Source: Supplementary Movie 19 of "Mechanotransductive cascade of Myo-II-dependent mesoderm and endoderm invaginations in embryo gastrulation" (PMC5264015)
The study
The authors work on living Drosophila embryos around gastrulation. They use gene knockdown, mutants, magnetic forces and indentation to ask how mechanical strain and gene expression contribute to the folding of the mesoderm and the posterior endoderm.

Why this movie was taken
It records the overall phenotype of an embryo injected with RNAi against three maternal genes that pattern the head-to-tail axis: bicoid, nanos and torso. Such RNAi was injected early, about 2.5 to 3 h before the end of cell formation. A companion movie shows a wild-type embryo. This is a single grey-scale panel in transmitted light, with no fluorescent marker, so contrast comes from the tissue itself. Part of the embryo is in view, with one rounded end at the right; its orientation is not labelled. The movie has 210 frames over 8910 s, so about 43 s per frame if evenly spaced. No clock or scale bar is seen in the first and last frames.

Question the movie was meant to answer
What tissue movements and shape changes, if any, does an embryo with these three genes knocked down make during the gastrulation period, and where and when?

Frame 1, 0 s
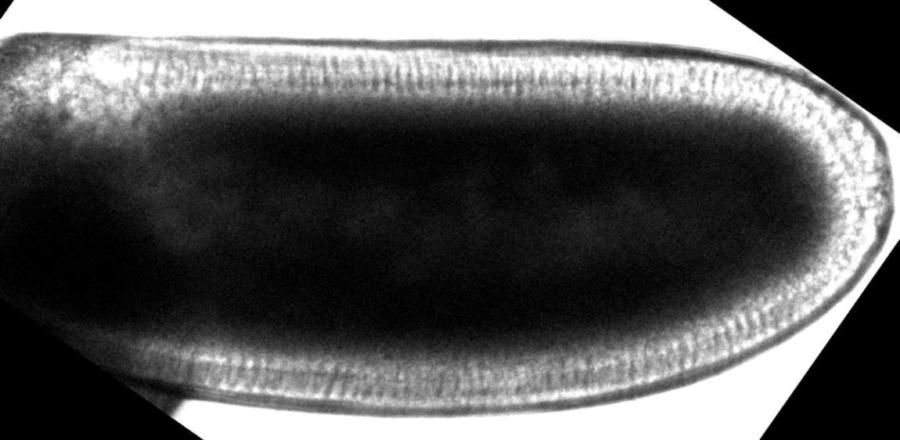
The embryo is a syncytium becoming an epithelium: several thousand nuclei sit beneath the surface, and membrane grows down between them to form one layer of columnar cells around a yolk mass. This is still under way, since a fine line crosses the radial striations a little under halfway through the clear layer, clearest on the more convex flank. It is probably the row of furrow canals, the leading tips of the ingrowing membranes, so the cells are still open to the yolk. The yolk looks dark because it scatters transmitted light.

In wild type, the ventral mesoderm then constricts its apices and folds inward, the posterior endoderm invaginates, and the germband extends by cell intercalation. Bicoid and Nanos pattern the head and abdomen, while Torso specifies both termini. Dorsal-ventral patterning is largely separate, so the knockdown tests which movements remain without head-to-tail information.

For now no furrow, fold or flattened posterior plate has formed. One flank is nearly straight and the other convex, as the dorsal and ventral sides of a fly egg are, so I take them as probably dorsal and ventral. Cells round the visible pole look coarser and less ordered than the flank cells, but I cannot yet call them pole cells. Near the opposite end, the layer gives way on the dorsal flank to a granular, disorganised patch, possibly injection damage.

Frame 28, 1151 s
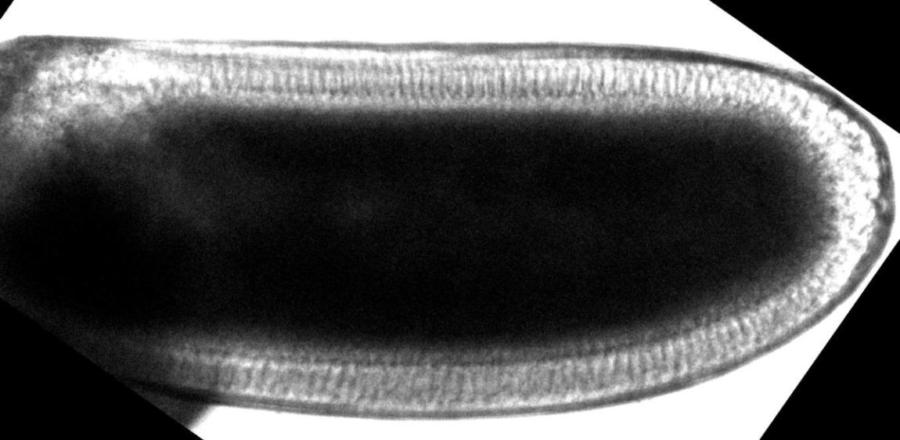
The embryo is still cellularising over these 19 minutes. On both flanks the line of furrow canals moves steadily toward the yolk, by about a twentieth of the embryo's width. Actomyosin and membrane delivery are known to carry these tips inward. Cell borders sharpen behind them, so this local building process continues without normal head-to-tail patterning. The tips have not yet reached the yolk and show no sign of stopping.

The cells are also displaced along the embryo. On the dorsal flank, columns next to the disorganised patch shift toward the visible pole, again by about a twentieth of the embryo's width, while columns near that pole drift slightly the opposite way. The flank is therefore being gently compressed along its length. Flow from a wound at the patch could push the cells; patterned morphogenesis is unlikely this early.

At the visible pole, the surface becomes more scalloped, with rounded, less regular cells, and draws back a little from the envelope, but it neither flattens into a plate nor folds inward. With cellularisation unfinished, the absence of furrows is not yet evidence of a defect.

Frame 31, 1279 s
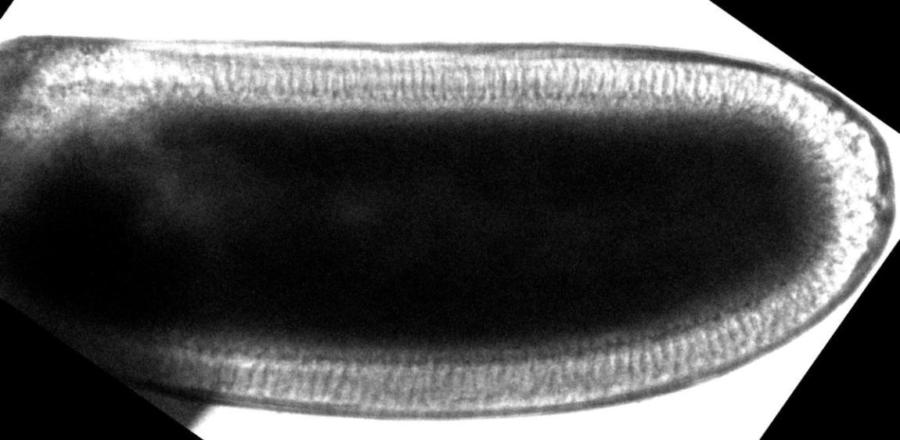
The epithelium holds its shape over these two minutes. Both flanks remain a single layer of upright columnar cells of nearly constant depth, and neither shows the apical flattening or shallow groove that would announce a mesoderm furrow in this optical section. The cells round the visible pole keep their scalloped outlines without forming a plate or moving toward either flank.

Near the opposite end, the granular patch and the hazy yolk beneath it shift only slightly, with no consistent direction, so this is probably minor flow of yolk and cytoplasm beside disorganised tissue rather than cell-driven folding.

The membrane tips continue their slow, steady creep, too small to change the look of the layer in two minutes. This stillness therefore reflects cellularisation in progress, not a stalled gastrulation, and it says nothing yet about missing movements. A furrow facing toward or away from the viewer could be hidden by the opaque yolk.

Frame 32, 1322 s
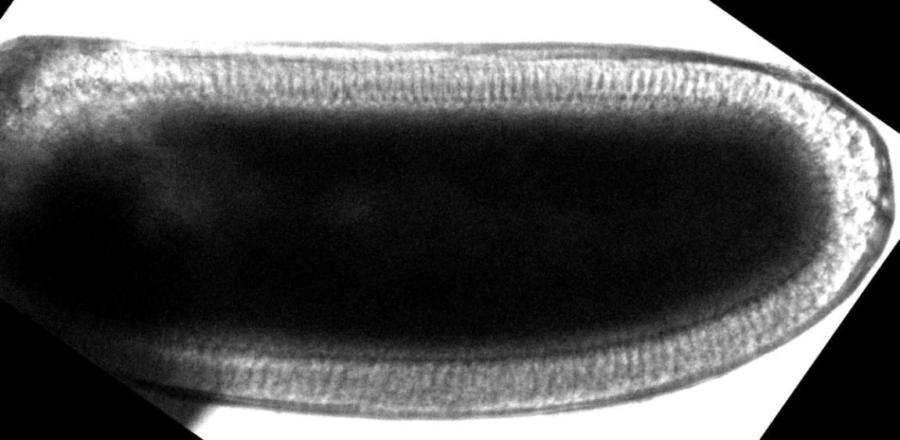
The epithelium makes no fold over these 43 seconds, and I see no cell movement that stands out from the slow cellularisation already under way. The embryo looks different because the plane of focus shifts between the two images: the line of membrane tips on the ventral flank abruptly becomes crisper, the striations there soften, and the fluid space on the dorsal flank appears to run farther, all in a single step while the tissue stays in register.

The change does make the biology easier to read. The line of furrow canals can now be followed along the ventral flank and some way round the visible pole, so the membranes seem to be advancing together in polar and flank cells. It also still lies short of the yolk's dark interior on the dorsal flank, which means the cells there are not yet full depth.

The visible pole forms no plate or pocket, and an interval this short, before cellularisation has finished, cannot establish that gastrulation movements are missing.

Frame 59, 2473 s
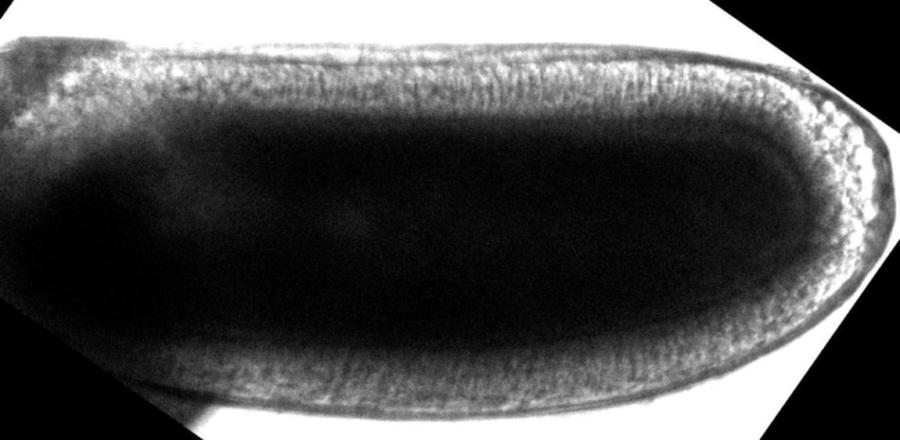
The embryo spends these 19 minutes still growing its cells inward. The line of membrane tips keeps descending on both flanks at nearly its earlier rate and remains detectable at 2473 s, now within the yolk margin. The arc that sharpens inside the yolk at the visible pole is the same line, continuous with both flanks, so it is probably the furrow-canal front of the polar cells passing from clear cytoplasm into yolk. Striations on both flanks become less regular, perhaps as nuclei shift and cell shapes diversify.

The pole contracts while this happens. Its cells round up into distinct lobes and their surface draws away from the envelope by about one lobe's width, most by about 2300 s, while dorsal-flank cells near the pole shift slightly away from it. The disorganised tissue at the opposite end also retracts, so the whole cell mass may be shrinking from its envelope.

Neither pole nor flank forms a pocket or furrow. In the companion wild-type movie, which starts with the membranes at similar depth, the pole cells are tilting dorsally and furrows indent by now. Here cellularisation is slower and apparently unfinished, so delay alone could still explain the difference.

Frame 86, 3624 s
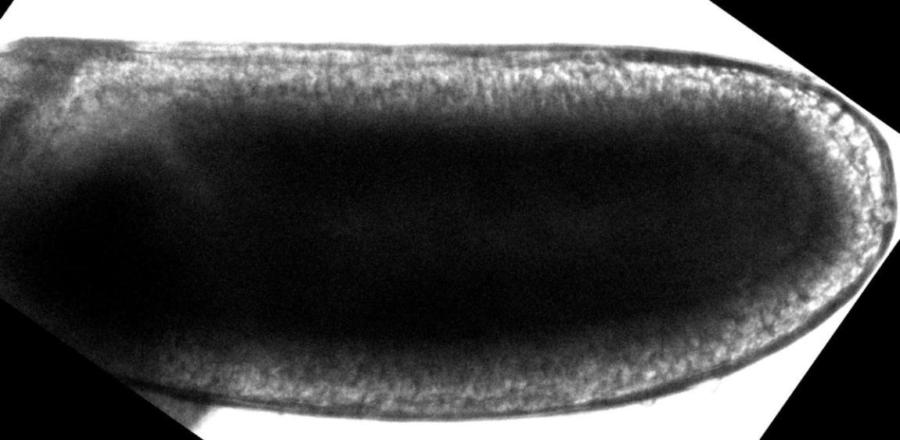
The embryo finishes its epithelium and then fails to start the wild-type movements. The line of membrane tips slows and stops by about 3100 s, so cellularisation is probably complete. In the companion wild-type embryo, the pole cells are carried into a dorsal pocket by 3370 s, and a cephalic furrow and dorsal folds cross the trunk. None of these forms here.

The polar surface instead relaxes: having drawn back from the envelope, it advances until it nearly fills the fluid space by 3411 s, and dorsal-flank cells begin returning toward the pole. Large rounded cells form a row outside a layer of finer cells on the dorsal shoulder, making them probable pole cells and this end probably posterior. They stay there, consistent with reduced Torso input; loss of the Torso-pathway gene torso-like is known to abolish endoderm invagination (PMC4636290). From about 2600 s small round bodies lie free beside them, perhaps extruded cells, and the slight cleft next to one at 3411 s does not deepen.

The ventral flank gradually loses its columnar striation; a focus change at 3370 s then exaggerates its cobbled look. In wild type a band of ventral cells sinks inward within minutes as the mesoderm folds. No such step shows here, though a furrow turned out of profile could be missed.

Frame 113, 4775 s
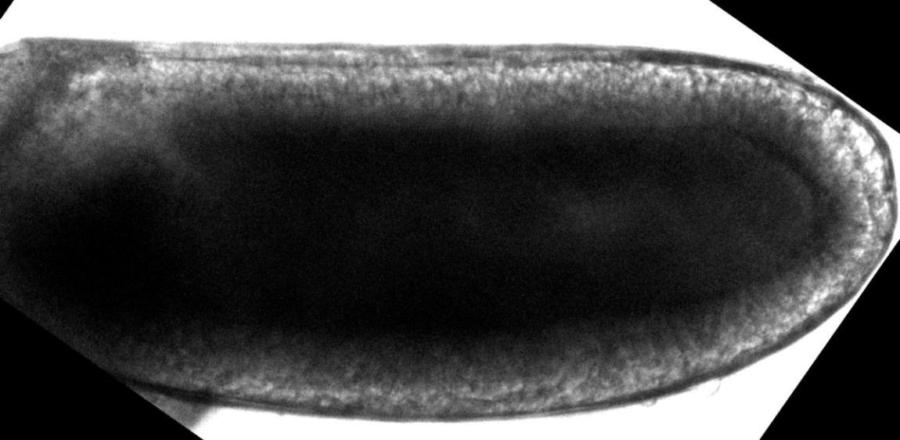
The embryo keeps an almost fixed overall form, so its finished epithelium stays active without folding. On the dorsal flank, the striations give way to a mottled texture and the tissue surface separates from the envelope over a longer stretch. The ventral flank stays cobbled and hazier. Shape change, division or focus could each contribute.

The large rounded cells, still probable pole cells, stay clustered on the dorsal polar shoulder for these 19 minutes. By 4604 s a flat, lens-shaped gap or cell lies beside them, but it does not deepen into a pocket. Cells along both flanks shift by only a few per cent of the embryo's width, whereas wild-type flank cells stream past over several times that distance in the same period. This strengthens the case that posterior endoderm invagination and germband extension are absent or very weak.

The arc inside the polar yolk stays where the membrane tips stopped and sharpens late, so it is probably the inner boundary of the finished cell layer against the yolk. A faint pale patch appears in the central yolk and stays in place, perhaps internal tissue or thinner yolk; it does not show whether a mesoderm furrow lies out of view.

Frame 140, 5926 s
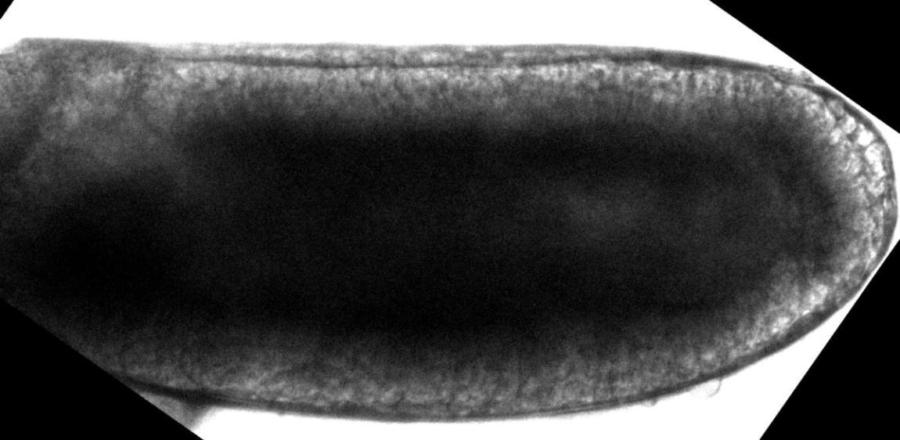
The shoulder opposite the probable pole cells, on the ventral side, begins to deform. From about 5300 s its surface flattens and dips away from the envelope, opening a small lens of fluid, while pale tissue beneath it starts to bulge into the yolk. Local cell shortening, apical constriction or crowding could each cause this. It lies away from the pole cells, so it is not a normal endoderm pocket, and it stays shallow.

About three quarters of an hour has now passed since cellularisation probably ended, and the wild-type embryo went from first tilt to closed pocket in about 25 minutes, so slow timing is a weaker explanation for the missing posterior endoderm fold. The probable pole cells remain on the same shoulder as large, rounded cells. Flank cells have moved only slightly, so germband extension still appears absent or very weak.

The dorsal flank's surface becomes a firmer line set off from the envelope, and upright striations are again clear near the polar shoulder. Focus steps at about 5030 and 5880 s contribute, so neither is a firm tissue change. The granular tissue opposite slowly loses its dark margins and spreads, probably by local flow beside damage. The arc in the polar yolk fades, while the pale central patch persists in place.

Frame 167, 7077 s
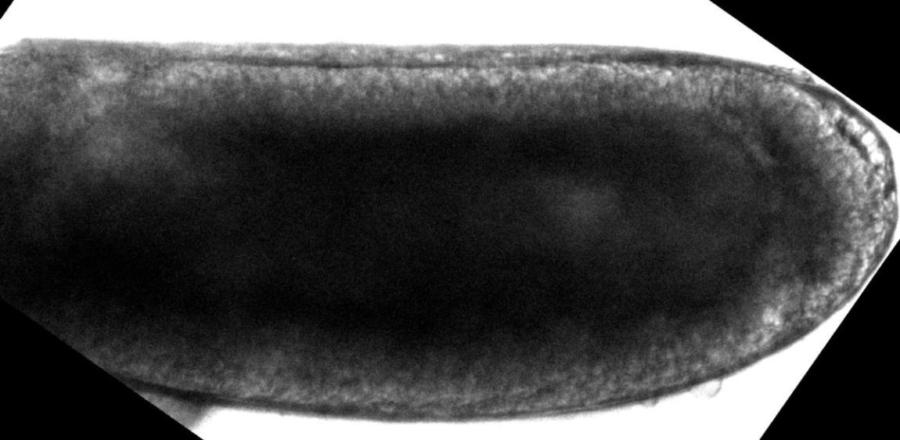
The epithelium on the ventral polar shoulder buckles. Its shallow dip sharpens from about 6260 s into a narrow notch with cells bulging on either side, and by about 6430–6950 s a dark line runs inward from the notch while a pale wedge of tissue projects into the yolk. At the same time the ventral flank nearest this shoulder starts to slide toward the pole. The sliding cells may be crowding against the polar cap and folding it, although local contraction could also pull them in. The notch stays narrow, becomes shallower by 7077 s, and takes in none of the probable pole cells, so it is not a midgut pocket.

The large rounded cells stay on the dorsal shoulder as a row pressed against the envelope. From about 6480 s a dark cleft separates them from the finer epithelium, clearest at the end. This supports their being pole cells lying outside the epithelium, which stays convex beneath them. A short streak also strengthens inside the yolk near them from about 6693 s; it could be a yolk boundary or internal cells.

The granular tissue at the far end continues to spread and blur. The central pale patch brightens and begins to drift slowly away from the pole, leaving a hidden mesoderm fold unresolved.

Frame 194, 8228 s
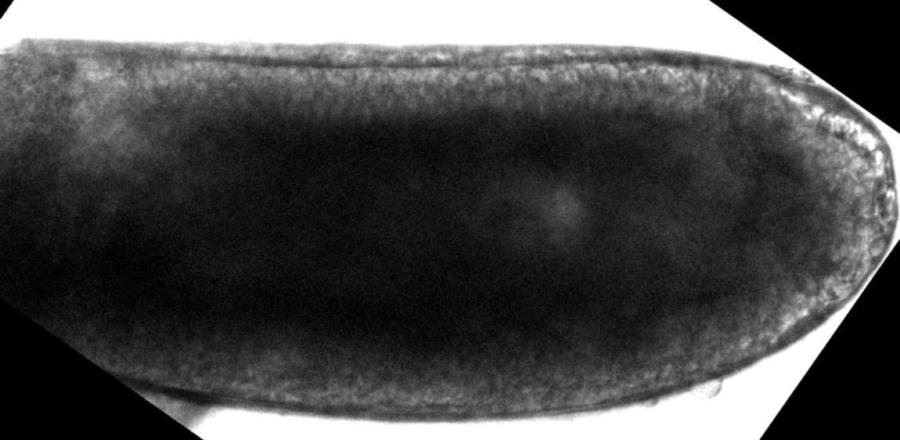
The tissue at this pole keeps moving but still builds no midgut pocket. On the ventral flank, cells near the pole continue to slide poleward, by roughly a twentieth of the embryo's width in these 19 minutes, while cells farther along the flank barely move, so the sheet between them is being stretched. This is the most sustained directed movement so far. It could be a weak remnant of germband extension or passive slackening; wild-type cells travel about a whole embryo width.

On the ventral shoulder, the notch and pale wedge flatten into the layer by about 7844 s, so the buckling was transient even though the sliding goes on.

The probable pole cells remain outside the convex epithelium. Their leading cell advances up the dorsal shoulder by about one cell diameter, with the cleft still beneath the row and a fluid gap opening toward the envelope. They are probably shifting or spreading locally. The streak in the yolk near them fades.

The central pale patch becomes brighter and more compact, and drifts steadily away from this pole by about a twentieth of the embryo's width. Slow yolk flow could carry it, but internal tissue remains possible, leaving the mesoderm question open. The dorsal flank stays unfolded and striated.

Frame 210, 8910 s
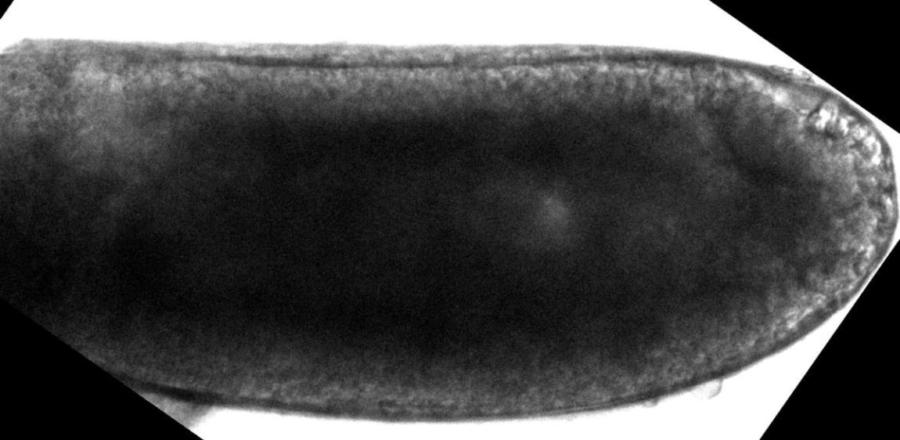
The embryo ends the movie still rearranging cells at the probable posterior pole, with no midgut pocket. The row of probable pole cells no longer advances; a cell just behind its leading end rounds out into a distinct lobe by 8697–8782 s. Ahead of it the epithelium draws away from the envelope, so a wedge of fluid widens there. This is probably local slackening or cell shape change; the dip stays shallow and does not swallow the pole cells. The cleft beneath the row becomes less distinct, leaving a compact cluster on a convex surface.

Cells of the ventral flank near the pole go on sliding poleward, slowly and without a fold. A dark streak in the yolk near the pole-cell shoulder sharpens again late, so its earlier fading cannot count as evidence against internal tissue. The central pale patch keeps drifting away from the pole at its earlier pace.

More than an hour and a half after cellularisation probably ended, the flanks remain unfolded. This supports absent endoderm invagination and strongly reduced germband extension, as expected from losing terminal and segmental patterning. Mesoderm folding is not seen in profile, but without a ventral view it remains unresolved.

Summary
The early Drosophila embryo turns a syncytium into an epithelium around yolk, then normally folds and extends it under patterned actomyosin contraction. Bicoid, Nanos and Torso supply the head-to-tail information; dorsal-ventral patterning is largely separate. Here the first step proceeds: membrane tips lie a little under halfway through the clear layer at 0 s, descend steadily and stop by about 3100 s, later than in the companion wild-type embryo. Meanwhile the polar surface withdraws from the envelope, most by about 2300 s, and returns by 3411 s. Flank striation then loosens, though several focus steps (about 1320, 3370, 5030 and 5880 s) exaggerate this. Large rounded cells, probably pole cells marking the posterior, stay on the dorsal shoulder; a cleft separates them from a convex epithelium by 7077 s, and they shift about one cell diameter. The ventral shoulder dips from about 5300 s, buckles into a narrow notch and flattens by 7844 s, while the nearby ventral flank slides slowly poleward until the end. The far end remains disorganised, probably by injection damage.

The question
The movie answers this largely for the endoderm and germband. The embryo makes only small local movements: polar withdrawal and return (until 3624 s), a transient ventral-shoulder notch (about 5300–7844 s), poleward sliding of the ventral flank by about a tenth of the embryo's width (about 5900–8910 s), and a shallow dip beside the probable pole cells (8697–8910 s). The wild-type embryo, starting with its membranes at a similar depth, forms a cephalic furrow, dorsal folds and a posterior pocket by 3370 s, and its flank cells travel about a whole embryo width. None of those folds appears here, so endoderm invagination appears absent and germband extension absent or very weak. The 3624, 6693 and 8910 s frames show this best. The inward step of ventral cells seen in wild type is also not seen, but mesoderm folding remains unresolved, because the orientation is inferred and yolk hides the interior. The opposite pole is out of view, and a single embryo cannot exclude injection damage or slowed development.

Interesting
First, the ventral shoulder buckles while the flank beside it slides toward the pole. Crowding against a pole that does not invaginate could fold the sheet; local apical constriction could instead pull it in. The movement is well supported, its cause a guess. Live Myosin II and membrane imaging with laser cuts would separate them.

Second, the probable pole cells rearrange without transport: a cleft opens beneath them, and a cell rounds into a lobe. They may be weakly motile or passively squeezed. Their identity is fairly likely, motility a guess. Vasa labelling with live membrane imaging would test both.

Third, a pale patch in the central yolk appears, becomes compact and drifts steadily away from the pole from about 5900 s, while a streak near the pole-cell shoulder comes and goes. Yolk flow is likeliest, internal tissue, even mesoderm, possible. Twist or Snail staining in cross-section, or tracking yolk granules with labelled nuclei in deep two-photon imaging, would decide.

